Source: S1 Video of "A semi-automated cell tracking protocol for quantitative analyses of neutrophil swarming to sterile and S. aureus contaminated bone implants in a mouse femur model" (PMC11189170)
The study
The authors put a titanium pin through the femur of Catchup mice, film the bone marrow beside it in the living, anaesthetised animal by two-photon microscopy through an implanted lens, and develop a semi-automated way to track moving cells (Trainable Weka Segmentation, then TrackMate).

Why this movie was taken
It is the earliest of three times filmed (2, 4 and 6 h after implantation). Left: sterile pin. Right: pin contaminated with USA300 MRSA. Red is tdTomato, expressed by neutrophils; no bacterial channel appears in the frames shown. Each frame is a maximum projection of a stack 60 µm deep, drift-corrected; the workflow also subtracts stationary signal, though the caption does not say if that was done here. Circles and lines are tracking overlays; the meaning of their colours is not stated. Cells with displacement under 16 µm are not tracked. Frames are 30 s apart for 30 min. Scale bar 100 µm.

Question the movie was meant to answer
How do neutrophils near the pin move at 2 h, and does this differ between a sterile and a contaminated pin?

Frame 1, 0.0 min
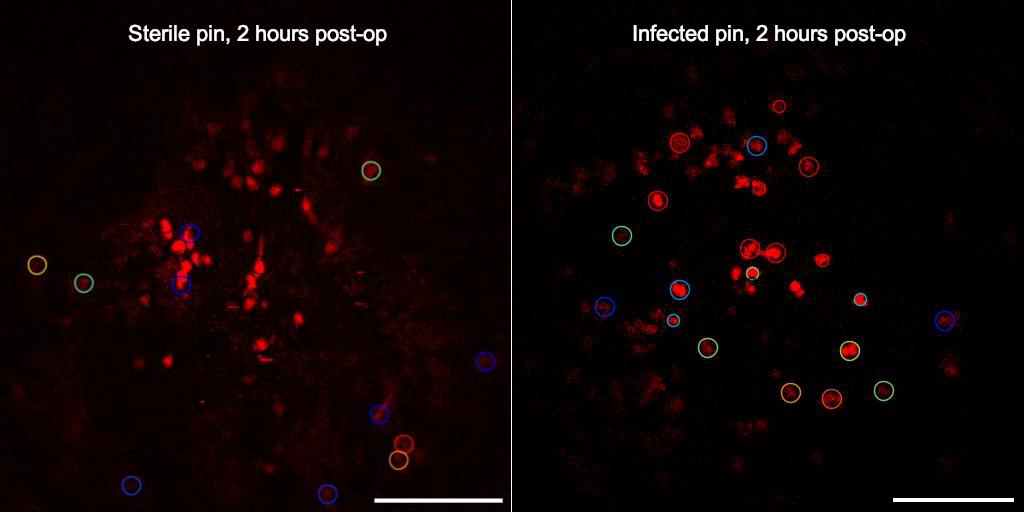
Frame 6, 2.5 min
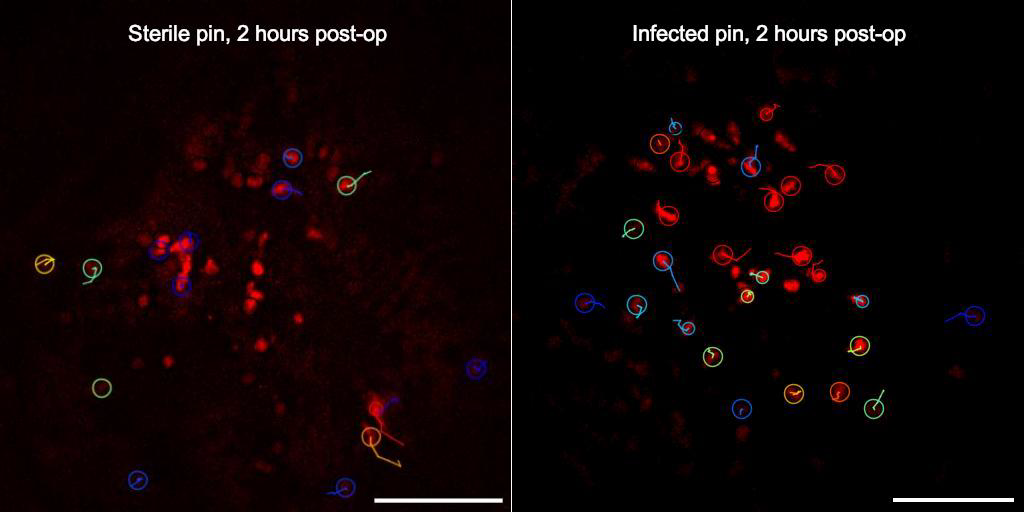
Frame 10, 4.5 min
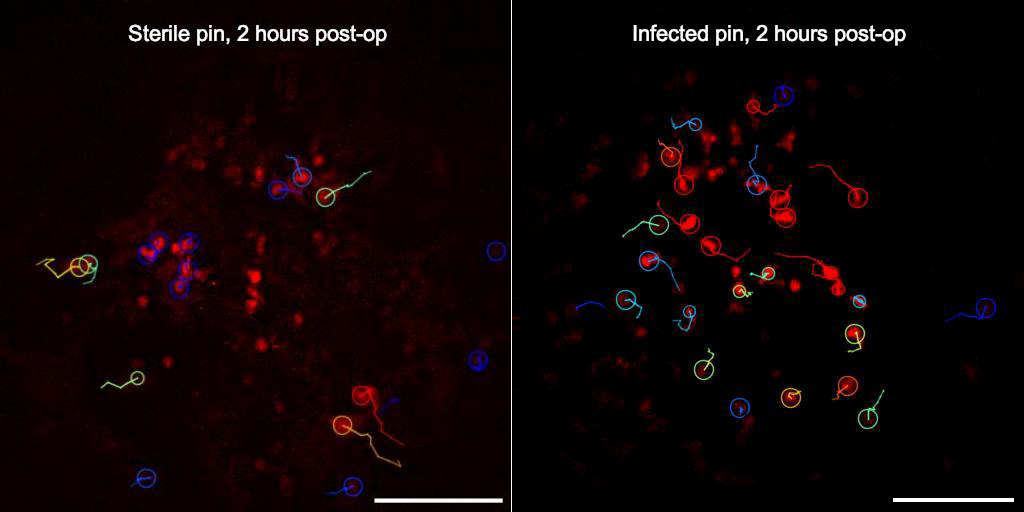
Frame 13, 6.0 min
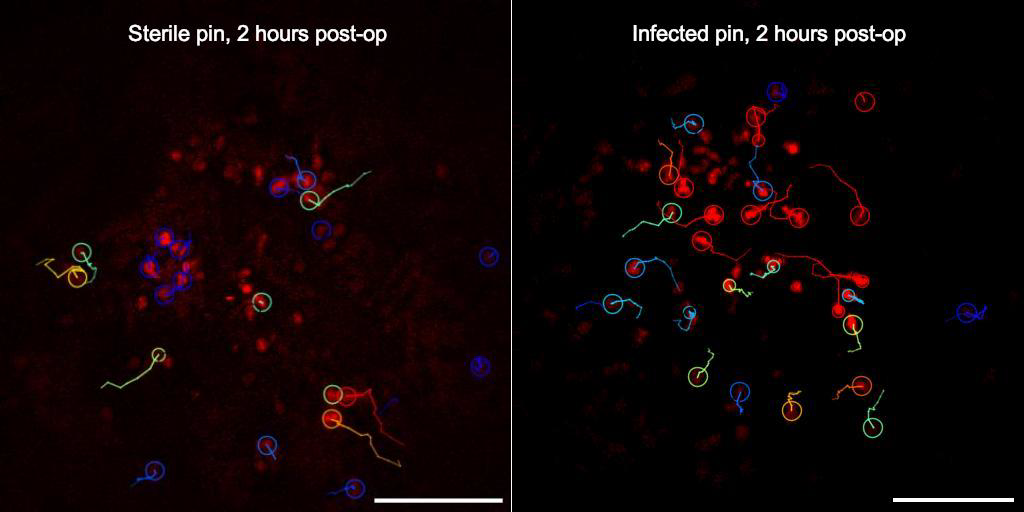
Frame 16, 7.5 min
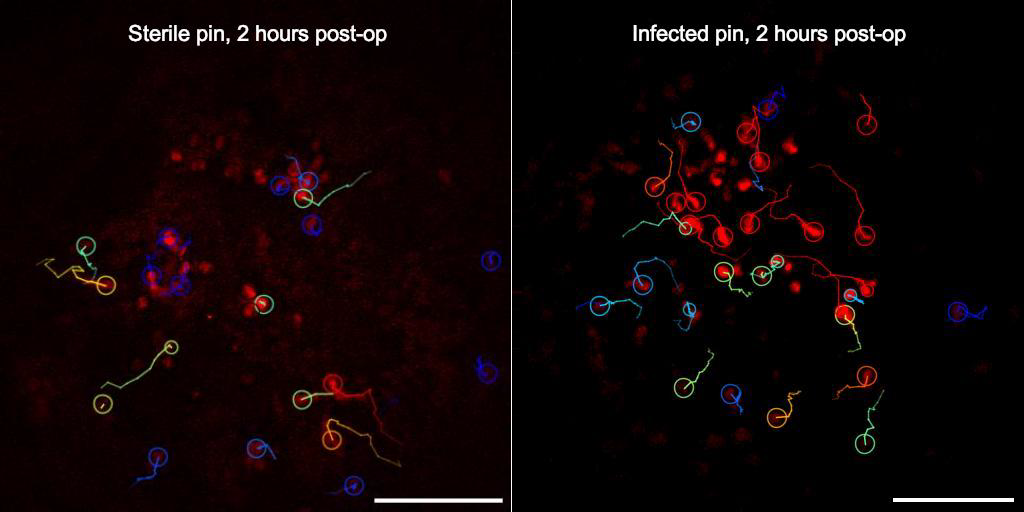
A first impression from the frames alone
A bright neutrophil group hollows into a ring and vanishes almost in place, while dim stationary cells nearby persist. Seen: the packed group opens into a ring around an empty centre by about 6-7.5 min, shifts only slightly outward, then fades until few cells remain by about 12.5-15 min. The short row fades over a similar period. Few tracks lead away, so crawling out within the imaged plane does not obviously account for the loss. Dim cells in the upper marrow barely move yet stay visible to the end, which makes general bleaching or simple subtraction of stationary signal a less complete explanation. Inference: the cells may have lined a sinusoid and left into blood, moved together in depth, dispersed from a resolving early cluster, or lost reporter by lysis. Marrow egress within minutes would be directly relevant to mobilisation by injury.

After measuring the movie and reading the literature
Neutrophil cluster rearranges and dims beside sterile pin
In one movie, a knot of about eleven bright marrow neutrophils beside a sterile pin crawls into a ring around an existing gap and dims over about twelve minutes, but so do many cells elsewhere, and the film cannot tell whether the knot dispersed, moved in depth or bleached.

Two hours after a sterile pin is placed, a knot of about eleven bright neutrophils sits left of centre with a short row beside it. The first reader saw it open into a ring and vanish almost in place while dim cells persisted, and offered exit into blood, depth movement, dispersal or lysis.

What would settle the cause cannot be run here: there is no raw depth stack, bleaching control, vessel dye or death marker. What follows is one group in one movie.

The rearrangement is seen. Within 5-7.5 min the knot becomes a ring about 32 x 43 um. Its centre does not empty: signal there stays at 50-62. Cells crawl round an existing gap, one down the left flank and along the bottom, another the opposite way. Whether a vessel lies there is unknown.

The disappearance is less simple. Group signal falls to 0.51 by frame 15 and 0.09 by frame 27, but 9 of 11 blobs are still counted at frame 15. Cells dim before they are lost. Some candidates remain to the lower left and right, and one tracked cell walks away, although incoming cells blur identities.

Cells outside give a mixed answer. Of eight near-stationary cells, six fall below half brightness by 12 min, against 9 of 11 group positions. That favours an imaging contribution such as depth shift or bleaching; depth is uncorrected because stabilisation works on a projection. But the two stationary cells nearest the group, about 45 and 72 um away, keep 0.97 and 0.89, and none of the eight is below half at 6 min. Summed signal outside the group stays near its start, background rises slightly, and late arrivals are bright. So a uniform imaging decline is not enough, and the first reader's caution about bleaching is partly right, though nearly all outside positions (33 of 36) fade by the end.

I infer a mixture: crawling and dispersal in plane and depth, plus some imaging decline, in shares that the film cannot separate. Exit into blood is possible for a few cells but unsupported.

The ring appears in neither of two other sterile recordings; strong early fading appears in one. The paper draws tracks of this recording in Fig 3A and apparently Fig 2 and discusses clusters only as a tracking limit. Neutrophils leaving transient clusters are already described in infected tissue, so what remains new is small: one cluster loosening beside a sterile pin in marrow.

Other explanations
1. Imaging decline alone (depth shift or bleaching of bright cells), about 10%: 6 of 8 stationary outside cells fade, but the two nearest do not.
2. Exit into a sinusoid, about 8%. For: cells move along a common oval, one down the left flank and round the bottom, another the opposite way. Against: no vessel label, no exit seen, brightness falls gradually before cells are lost.
3. Lysis, about 3%: no burst or fragments noticed, and no death marker.
4. Minimum-projection subtraction alone, about 3%: it is the standard workflow and evident in the infected panel (temporal minimum 0), uncertain in the sterile panel (median minimum 8). It cannot create a decline but would make a partial one look complete.
5. Frame-by-frame display rescaling, about 1%: background steady.
In-plane drift is excluded at the frame level: sampled frame-to-frame shifts were 0.5 px or less.

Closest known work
Nearest known: PMC9038224 (review, opened by passages): neutrophils often leave clusters and re-route under transient swarming in infected mouse tissue, and disperse from zebrafish wounds by receptor desensitisation. Same: a small cluster loosens and cells move off. Differs: infected tissue or fish wounds, with dispersal shown. Left as new: only a ring-wise rearrangement of one small cluster beside a sterile pin in marrow, cause unknown.
PMC7683517 (review, opened by passages): marrow neutrophils clustered round vessels; egress after G-CSF, otherwise rare. Differs: vessels labelled.
PMC10777075 (opened by passages): swarm phases and termination, in vitro chip.
PMC5735140 (opened by passages): LIMB method, axial resolution about 7-8 um; no neutrophil clusters in passages read.
PMC11189170 (source, opened): same recording; clusters treated as a tracking limit.

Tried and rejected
My earlier view that a recording-wide imaging decline explains most of the loss (70%) was withdrawn after a check: the two stationary cells nearest the group stayed at 0.89-0.97 at 12 min. Time reversal (0.36 forward, 0.66 reversed for all bright blobs) is weak for stationary bright cells: reversed 2 of 4 below half against forward 3 of 5. Registration to frame 1 failed after frame 11 because cells change. Overlays were inpainted. Automatic links through the cluster were not trusted for individual fates. Position (265,424) held no cell at frame 1 and was dropped.

